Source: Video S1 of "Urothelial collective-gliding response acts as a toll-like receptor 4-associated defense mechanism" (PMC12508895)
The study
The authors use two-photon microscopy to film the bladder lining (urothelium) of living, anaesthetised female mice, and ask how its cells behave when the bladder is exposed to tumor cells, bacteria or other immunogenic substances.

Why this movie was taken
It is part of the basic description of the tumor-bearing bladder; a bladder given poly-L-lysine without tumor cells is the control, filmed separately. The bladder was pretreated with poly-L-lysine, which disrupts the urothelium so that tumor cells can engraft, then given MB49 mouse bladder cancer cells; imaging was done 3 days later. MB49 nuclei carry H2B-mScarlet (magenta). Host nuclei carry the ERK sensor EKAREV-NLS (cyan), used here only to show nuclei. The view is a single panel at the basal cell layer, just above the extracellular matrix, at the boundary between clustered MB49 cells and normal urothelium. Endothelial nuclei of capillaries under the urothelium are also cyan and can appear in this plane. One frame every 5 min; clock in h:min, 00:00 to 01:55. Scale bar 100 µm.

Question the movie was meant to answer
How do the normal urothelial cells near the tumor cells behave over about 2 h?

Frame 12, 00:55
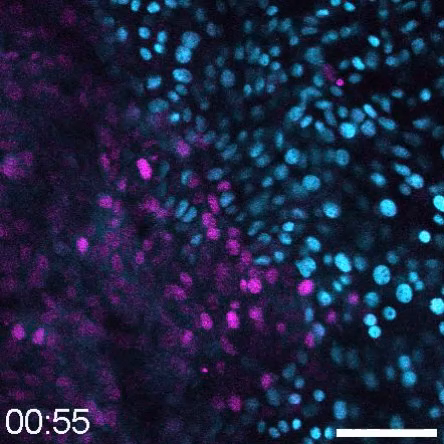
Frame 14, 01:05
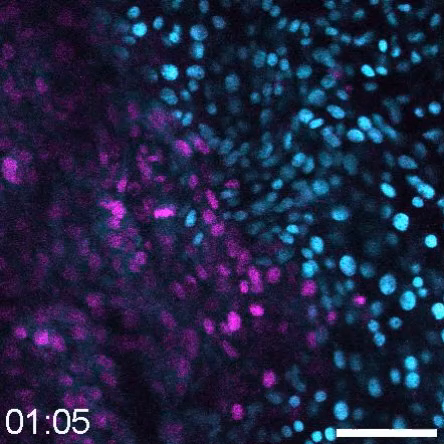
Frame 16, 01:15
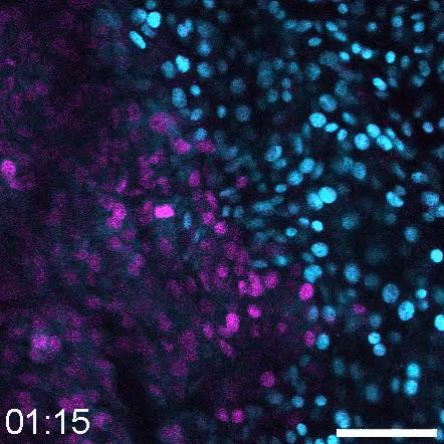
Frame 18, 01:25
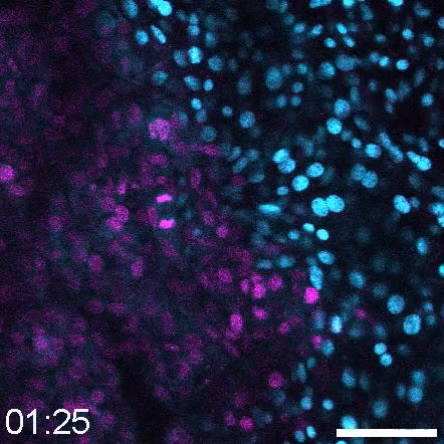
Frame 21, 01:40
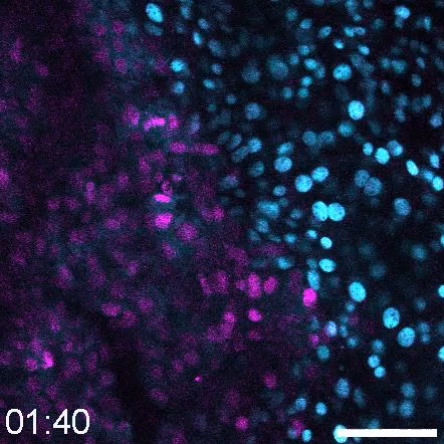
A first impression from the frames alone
The host stream turns around a pivot inside host tissue, and the flow pattern reorganises within an hour. Seen: outer host nuclei curve back past the bulge, while those by the upper border swing from moving away from the tumor to moving straight up its edge. Large nuclei between these arms move about 1 µm in the last 5 min. Known from other work: dense epithelial sheets can form vortices when crawling cells are confined or when polarity aligns between neighbours. Inference: the turn may be set by a slow or anchored patch of host cells rather than by the tumor edge alone. A rotating stream would keep exposing the same cells to the tumor instead of carrying them away. Slow twisting of the wall is not excluded.

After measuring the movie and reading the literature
Bladder cells near tumor form partial whirl
In one movie, normal bladder-lining cells streaming past a tumor changed from a one-way curved stream to a partial clockwise whirl around a slow spot, and at least some of the cells now at that spot had drifted in rather than being anchored there.

This is one movie from one animal. Motion of the matrix beneath, 3D layering and the cause of the turn could not be tested, and no pivot was found in the three other movies opened.

Three days after tumor cells are placed in the bladder, the normal lining glides as a sheet. The first reader proposed that here the stream turns around a pivot inside host tissue, reorganises within an hour, and may be steered by an anchored patch of host cells.

The motion is real. Relative to tumor nuclei, host cells first run right along the top and down the outer side, already curving clockwise, with little movement beside the tumor flank. From about 01:00 cells at the upper border veer upward, and by 01:40 they run up the tumor edge at 6-9 µm per 5 min while outer cells still move down. Only 52 tracks span the change. The nine at the border turned a median 91 degrees counter-clockwise, and five of the nine went from downward to upward; eighteen outer tracks turned 12 degrees the other way. Rotation around the slow spot rises from 7-13 to 29 degrees per hour, although a narrower window fails in one late interval. The loop is open: no clear return flow is seen below.

The anchored patch is not supported as stated. Three of six large late nuclei had travelled 41-86 µm, with about 50 µm of the longest paths easy to follow; one moved only 9 µm while tracked. Slowing is modest: median speed over eight pivot tracks fell from 3.3 to 1.5 µm per step, but one of the two longest tracks barely changed step size. The place was slow earlier, when other cells filled it. I infer a position in the flow rather than fixed cells.

Tumor nuclei do not rotate steadily, and uniform drift cannot make rotation, though it moves the still point by 22-38 µm. Fewer host nuclei are in view late, but large nuclei and small neighbours move alike. The vehicle movie shows at most 3 degrees per hour and the dasatinib movie at most 6, against up to 28 before drug, which fits active migration.

The paper plots the curved tracks in Figure 1E and pools directions over two hours; in what I viewed it does not describe rotation or its change with time. Transient vortices that redirect cells are known in cultured keratinocyte sheets, and streaming past fixed obstacles in mouse skin. What is left is one in vivo example beside a tumor.

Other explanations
1. Stalled or anchored cells, or a sticky matrix spot, steer the flow: about 12%. For: some nuclei (445) barely moved, and slow speed persists at one place. Against: 3 of 6 large nuclei came from elsewhere. A matrix spot is untested.
2. Wall twist or stretching: about 8%. For: no landmark; divergence is positive late, 0.34/h [0.12,0.58]. Against: tumor nuclei rotate -0.55 to +0.96 deg per step with changing sign, no steady turn; vehicle and dasatinib movies do not rotate.
3. Layers or focus change: about 8%. For: host nuclei in the right half fall from 157-187 (frames 1-16) to 119-140 (frames 17-24), and only 52 tracks span the change. Against: tracked cells turn; big nuclei and small neighbours move alike (243 pairs, correlation 0.75 and 0.80; near the pivot 43 pairs, 2.75 versus 3.04 µm/step). 2D data cannot exclude it.
4. Registration: about 2%. Uniform drift cannot create rotation, but a tumor offset of -2.5 µm at step 20 does shift the still point by tens of µm.

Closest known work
Nearest: PMC11023523 (opened, passages): HaCaT monolayers form moving vortices and antivortices that annihilate and reverse local direction. Same: transient vortex core redirecting cells. Differs: 2D culture, no tumor. Left as new: one in vivo case beside a tumor.
PMC12508895 (source, opened): same streaming and curved tracks; no pivot or change with time in what I viewed.
PMC7723264 (opened, passages): mouse skin basal cells stream round hair follicles without changing overall direction; differs as no swirl or reversal in the passages read.
PMC9943890 (opened, passages): free T84 colonies rotate without confinement; whole isolated colonies.
PMC7075903 (abstract opening only): swirl-like correlations from persistent motility plus sheet elasticity.
PMC12424739 (abstract opening only): rotation of fly egg-chamber epithelium.

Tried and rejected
Anchored patch as stated: not supported, 3 of 6 large nuclei arrived from elsewhere, though 445 hardly moved. Closed vortex: no clear return flow on the south side. Separate layers: not supported by the neighbour test. Rigid rotation of the view: tumor nuclei show no steady turn. Repetition of a pivot in other movies: not found, 0 of 3. The highest early rotation scores in the main movie (42-63 deg/h at x 160-180, y 80-120) exceed the late pivot value; they lie at the tumor-host border and were not used, but they show that shear and rotation at the border precede the pivot. Pair rotation in the pivot is weak support: one pair's gap grew from 13 to 24 px, and the other pair first turned counter-clockwise (-20 to -60 deg, frames 1-10) before turning clockwise.

